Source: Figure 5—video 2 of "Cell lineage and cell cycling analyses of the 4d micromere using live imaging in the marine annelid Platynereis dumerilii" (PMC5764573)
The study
The authors film living embryos of this marine worm and follow single cells descending from one early cell, the 4d micromere, while a reporter shows their cell cycle state.

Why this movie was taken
It is an additional embryo, for comparison with the main filmed embryo. mRNA was injected into the D quadrant, the source of 4d, at the four-cell stage; cells from the other quadrants are unlabelled and look dark. Red is HistoneH2A-mCherry (nuclei, chromosomes). Green is both EGFP-caax (cell membranes) and mVenus-Cdt1 (nuclear; high in G1, low in late S and early G2, spread through the cell during mitosis). Red plus green nuclei look orange to yellow. Single panel of 3D projections of confocal stacks (60–70 µm deep, roughly the near half of the embryo), every 12 min for about 13 h. The embryo is held in agarose. No clock or scale bar; embryos are about 160 µm across. Exact starting age and viewing angle are not stated.

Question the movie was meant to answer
How do the labelled cells divide, cycle and move as the embryo develops?

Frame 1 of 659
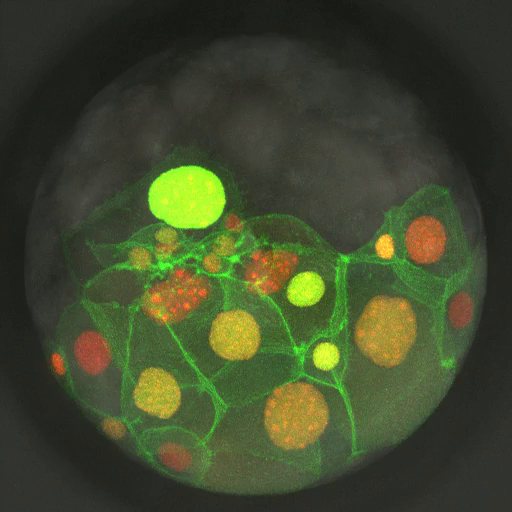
This is a spirally cleaving *Platynereis* embryo, in which asymmetric divisions give early cells distinct sizes and fates. The D quadrant founds much of the trunk: in earlier lineage work, 2d made trunk ectoderm, while 4d split into left and right mesoteloblasts, which budded off four small primordial germ cells before making mesoderm [PMC3348064]. Because mRNA went into the D quadrant, its descendants carry the histone, membrane and Cdt1 reporters, while the other quadrants, including yolky macromeres, stay dark. The movie asks when each labelled cell divides, how long it stays in each cycle phase, and where its daughters go.

Cleavage is well advanced and the cells are out of step. The exceptionally large nucleus beside the unlabelled yolky region, packed with Cdt1, is almost certainly the 4D macromere, in G1 or late G2. Next to it, two large nuclei low in Cdt1 with bright histone-rich foci fit late S or early G2. These are the mesoteloblasts, and the small nuclei between them and 4D are their first daughters, probably including the primordial germ cells: the authors label the same arrangement in their main embryo, filmed from about 8 h after fertilization. The broad surrounding cells are probably 2d-derived ectoderm. Two of the smaller nuclei there are Cdt1-rich, as in G1, whereas others are intermediate or low. No cell shows an obvious mitotic figure.

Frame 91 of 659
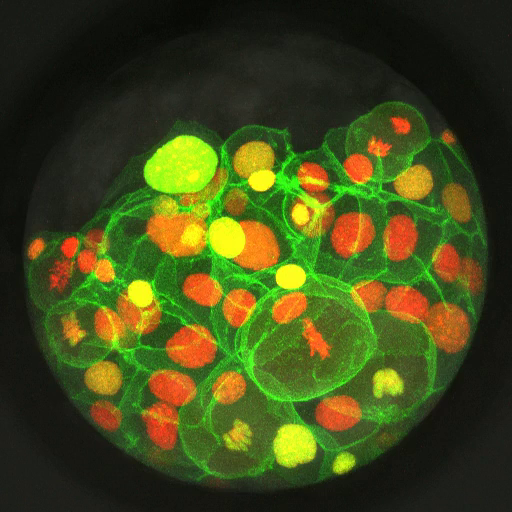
The two large paired cells are behaving as mesoteloblasts. Over about 1.8 h, each nucleus repeatedly breaks down and re-forms. One cell enters mitosis about 12 min before the other, then both divide at nearly the same time twice more, every 36 min. Small nuclei accumulate between them and the macromere, as expected if each round buds off a small daughter while the parent stays large, although individual births are hard to follow in projection.

The 4D macromere does not divide in this interval and its nucleus stays Cdt1-rich, so it is held in a long G1 or a long late G2. Several small surface cells also keep Cdt1-rich nuclei, including two from the start, so they probably cycle slowly.

Their presumed 2d-derived neighbours divide asynchronously, rounding up for mitosis: one large cell is now in metaphase and another is finishing anaphase. Lobed, Cdt1-rich nuclei appear just after such divisions, so they have probably just re-formed and entered G1.

The labelled sheet is already spreading over the yolky cells, and the dark share of the visible face falls from about 40% to 20%. This fits epibolic gastrulation, in which micromeres overgrow the macromeres [PMC3348064], though slight embryo rotation could contribute.

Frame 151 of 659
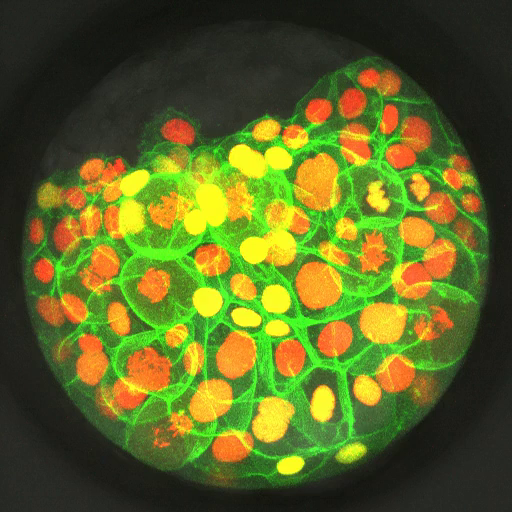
The 4D macromere has now divided. Its Cdt1-filled nucleus breaks down within 12 min, Cdt1 spreads through the cell and the chromosomes condense; soon afterwards a Cdt1-low nucleus about half the diameter (roughly 10 instead of 22 µm) sits beside the yolk, and its sister is probably hidden under the small cells. High Cdt1 right up to mitosis shows that a Cdt1-rich nucleus need not be in G1.

The mesoteloblasts support this. Both divide early in the interval and re-form large nuclei low in Cdt1; Cdt1 then about doubles relative to histone over some 24 min in the two together, and both are condensing chromosomes again now. This round took about an hour, compared with 36 min earlier, so their cycle is lengthening, probably through added S or G2 time. A surface cell beside 4D likewise accumulates Cdt1 for about an hour, then rounds up and divides.

The large 2d-derived cell in metaphase earlier completed division; its two nuclei start Cdt1-rich and lose it within about 12 min, so G1 there is very short. Its relatives keep dividing out of step. A group of five small cells near the presumed midline, including two newborn sisters, behaves differently: one loses Cdt1 by now, as on entering S phase, while four keep compact, Cdt1-rich nuclei, probably in G1.

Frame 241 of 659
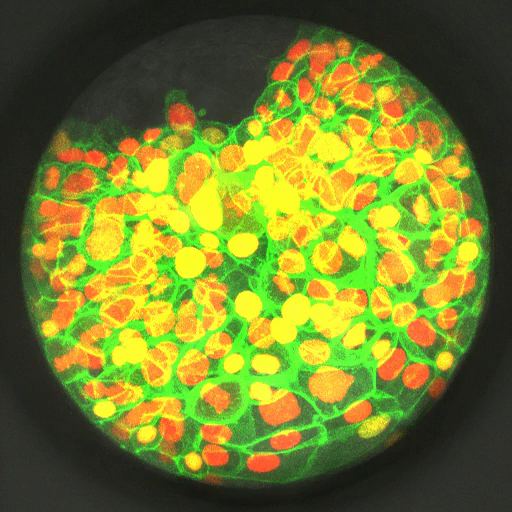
The presumed 2d-derived ectoderm is dividing much faster than it grows, so over about 1.8 h broad cells give way to many smaller ones. Mitoses remain asynchronous: two large neighbours round up and reach anaphase early, others follow singly, and one rounded cell still holds condensed chromosomes. In one division the re-forming chromosome sets are already rich in Cdt1, but nearby large nuclei are low within about 12 min, again suggesting that G1 is brief in these cyclers.

Other cells behave differently. The four presumed midline cells still hold Cdt1-rich nuclei, now larger and rounder, without visible mitosis, favouring prolonged G1 over late G2. Two cells at the margin of the sheet show both outcomes: one loses about two-thirds of its Cdt1, relative to histone, within 12 min and then stays low for the rest of the interval, as expected on entering S phase, while the other stays Cdt1-rich throughout. Slowing the cycle therefore does not always mean leaving it.

Labelled cells advance from both sides around the dark yolky region, strengthening the case for spreading. Overlying cells now obscure the mesoteloblasts; diffuse Cdt1 around condensed chromatin there suggests one is probably dividing.

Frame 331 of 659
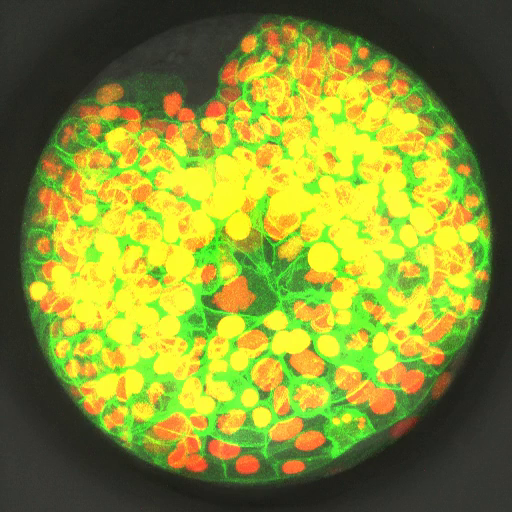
The presumed 2d-derived ectoderm is still dividing faster than it grows, and its cells are now small and densely packed. One large cell beside the dark yolky region rounds up and separates its chromosomes within about 24 min, and only smaller nuclei remain there afterwards. Compact Cdt1-rich nuclei become much commoner, and several large round ones around the midline, descended from the small group held since the first hours, persist without visible mitosis. More cells are therefore probably spending longer in G1, although reporter build-up and overlap in the projection exaggerate the Cdt1 signal.

Not every cell joins them: at the posterior end, large lobed Cdt1-low nuclei, fitting late S or early G2, lie in broad, thin cells whose membranes converge, possibly as surrounding tissue rearranges. The authors mark the matching place in their main embryo as the future anus.

Labelled cells narrow the dark yolky region from both sides. The thin membrane sheet ahead of their nuclei suggests active spreading, with some rotation possible.

On the opposite side, the marginal cell that had kept one Cdt1-positive nucleus for about 4 h now contains several small round chromatin bodies. The nucleus is intact 12 min earlier and no mitotic figure is seen, which suggests nuclear fragmentation and cell death, although a division between time points with separate micronuclei could look similar.

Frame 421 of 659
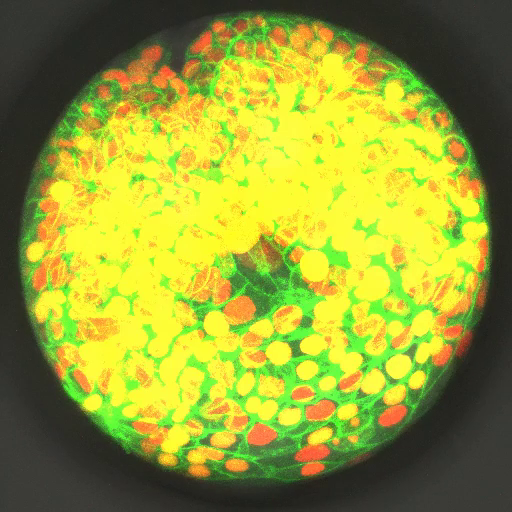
The presumed 2d-derived ectoderm is shifting from fast division toward a slower cycle, most clearly on the side away from the closing yolky region. There, broad cells with large Cdt1-low nuclei give way over about 1.8 h to smaller, evenly spaced cells, most with compact oval Cdt1-rich nuclei. These are probably daughters held in G1, possibly starting to differentiate, although late G2 could look similar. A few neighbours and marginal cells stay low in Cdt1, so the change is not uniform. In the crowded middle, saturated, overlapping signal hides individual cycles, but a large Cdt1-rich nucleus beside the posterior end persists throughout without visible mitosis.

The broad cells at the posterior end are still cycling: early in the interval one with a large Cdt1-low nucleus rounds up with condensed chromosomes, and smaller low nuclei then lie in its place. This supports late S or G2 for the low state there. The dark patch is thus not an open hole but a roof of a few broad, thin cells.

Labelled cells from both sides have nearly closed over the dark yolky region, completing the epiboly seen from the start. The leading nuclei are mostly Cdt1-low and sometimes elongated toward the gap, as expected if these cells are migrating or being stretched.

Small round chromatin bodies remain near the suspected dying cell, now more scattered. Their failure to re-form an obvious single nucleus modestly favours fragmentation over a normal mitotic exit.

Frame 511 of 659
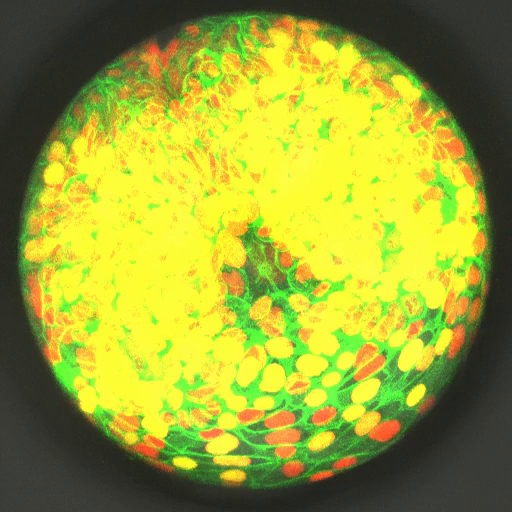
The labelled tissue is being reshaped while it still divides slowly. Cells from the two sides meet over the former yolky gap, leaving a narrow seam where elongated nuclei and membranes crowd together, and slender cells fan inward from it. This is probably the ventral midline, which the authors describe as zipping up in their main embryo. Pulling or crowding at the junction could align the cells, as could active intercalation. The dark patch at the posterior end narrows but persists, and membranes converge on a point within it, perhaps through local apical constriction.

In the thin ectoderm opposite the seam, cells stretch and line up, including two neighbours with spindle-shaped, Cdt1-low nuclei. At least two Cdt1-low cells there divide: one broad cell, whose nucleus roughens and is replaced by two, and one at the margin, where condensed chromatin gives way to separate nuclei. Others, notably a large marginal nucleus, stay Cdt1-low for about 1.8 h without visible mitosis. Together these suggest that the low cells are in a lengthened S or G2 rather than out of the cycle, although reporter dilution could also contribute.

The chromatin fragments dwindle within a granular patch and are no longer distinct, about 3 h after they appeared, strengthening the case for cell death and clearance, though neighbours could be hiding them.

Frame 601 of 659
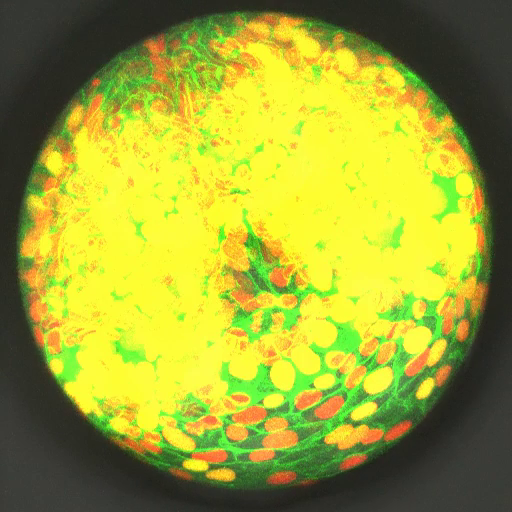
Several of the long-lived Cdt1-low cells in the thin ectoderm now divide, which shows they were in a lengthened S or G2 rather than out of the cycle. The large marginal cell, low for at least 2 h, condenses its chromosomes about 24 min into the interval and has two low nuclei 12 min later. One of the spindle-shaped neighbours divides at about the same time and the other just after. Cdt1 in the marginal nucleus shows no clear rise beforehand, so the late-G2 recovery seen in the mesoteloblasts is brief or absent here. Another long marginal nucleus loses about half its Cdt1 relative to histone within some 24 min and then stays low, favouring entry into S phase over slow reporter dilution.

The labelled tissue is also closing and packing. The dark patch at the posterior end narrows to a slit as mostly Cdt1-low or intermediate nuclei crowd its margins. The earlier membrane convergence fades within about 40 min, which weakens the case for sustained apical constriction there. At the seam, the outer notch flattens and slender cells lie side by side, consistent with the two sides consolidating, although rotation could contribute.

Between the thin sheet and the slit, a few large, rounded Cdt1-rich nuclei hold steady for over an hour. Prolonged G1, perhaps with differentiation, is likelier than imminent mitosis. One large nucleus beside the slit instead slowly loses some Cdt1. Elsewhere, saturated overlap hides individual cycles.

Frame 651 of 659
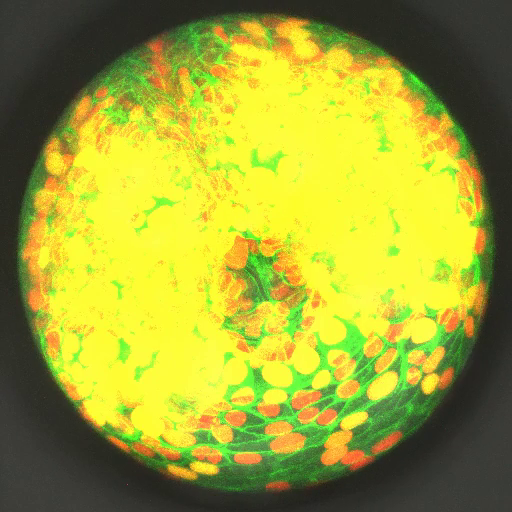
The thin ectoderm is still proliferating slowly, with more of its long-lived Cdt1-low cells reaching mitosis. Over about an hour, one cell with a large Cdt1-low nucleus rounds up within some 12 min and leaves two smaller nuclei side by side. A second large Cdt1-low nucleus is replaced by two soon after, and a spindle-shaped cell nearer the margin gives two small nuclei late in the interval. The long marginal nucleus that lost Cdt1 earlier probably divides too. None shows an obvious Cdt1 rise beforehand. The first pair stays Cdt1-low for at least 40 min, suggesting slow reporter recovery, fading supply from the injected mRNA, or a short G1.

The large, rounded Cdt1-rich nuclei between this sheet and the posterior end persist undivided, further supporting prolonged G1. The exception is the large nucleus beside the slit, which keeps losing Cdt1 without dividing; it may be entering S phase late, though fading reporter could do the same.

The slit at the posterior end does not seal: its cleft toward the seam shuts while the rest rounds into a pit. Narrow nuclei line its rim, perhaps because wedge-shaped cells are bending inward. The authors label this region the future anus in their main embryo, so the pit may be an early step in forming it.

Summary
D-quadrant descendants build much of the worm's trunk by dividing on lineage-specific schedules while they spread over the yolky cells. At first, a few large cells sit beside unlabelled yolk. Over the first 1.8 h, the two mesoteloblasts cycle every 36 min while small nuclei accumulate nearby. By 3 h, their cycle has lengthened to about an hour, and Cdt1 rises before mitosis. The 4D macromere also divides, just after 1.8 h.

The presumed 2d-derived ectoderm divides asynchronously into many smaller cells by 6.6 h. Compact Cdt1-rich nuclei become common, suggesting more time in G1, although late G2 can look similar and reporter build-up and overlap inflate the signal. Epiboly runs from the start: the unlabelled share of the visible face falls from about 40% to 13% by 3 h and almost to nothing by 8.4 h, leaving a seam that is probably the ventral midline. Meanwhile, the thin ectoderm opposite stretches and aligns. Some of its cells linger with low Cdt1 for 2 h or more, then divide from about 9.5 h onward. At the posterior end, a patch of broad cells narrows into a pit lined by narrow nuclei.

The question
Partly answered. Early divisions are clear: frames 1–91 show repeated mesoteloblast mitoses, and frame 151 shows paired mitoses after a longer cycle. Frames 151–331 show asynchronous ectodermal division, while frames 471–651 show slow division continuing in thin ectoderm. Movement is clear at tissue level: labelled cells cover most of the yolky gap in frames 1–241 and finish by about 511, although rotation may contribute; in a sister embryo seen from a different angle (Sample B) the gap is still open at the end.

Cdt1 separates broad states, but high signal can mean G1 or late G2. Twelve-minute sampling makes short cycle times approximate. After about frame 331, overlap and saturation prevent lineage tracing in crowded tissue; mesoteloblasts are already obscured by frame 241. The authors' labels in their main embryo support the identities of 4D, the mesoteloblasts and the posterior end, but individual 4d fates remain unresolved here.

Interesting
1. The 4D macromere holds Cdt1 for more than 1.8 h, then divides (frames 91–121), leaving a smaller Cdt1-low nucleus; it also divides in both other filmed embryos. This could reflect a long G1 or a long G2 with Cdt1 re-accumulation. The delay is certain, the phase uncertain. EdU pulses plus a geminin-type reporter would distinguish them.

2. One marginal cell, Cdt1-positive for about 4 h, replaces its nucleus with several round chromatin bodies (frame 331) that dwindle over about 3 h. Programmed death, or death after faulty division, is likely but unproven; injection or imaging damage is possible. Caspase staining or TUNEL in uninjected, unimaged siblings, with faster filming, would test this.

3. Four small midline cells stay Cdt1-rich from about frame 131, enlarge, and come to lie around the posterior end; one can be followed undivided for nearly 7 h, and similar cells ring the same place in the main embryo. One large nucleus there loses Cdt1 late (frames 511–651). They may be leaving the cycle early to differentiate around the future anus; that fate is speculative, though the persistence is clear. Hindgut and differentiation markers, EdU and longer tracking would test fate, while local myosin inhibition or laser cuts would test whether the pit forms by inward bending.

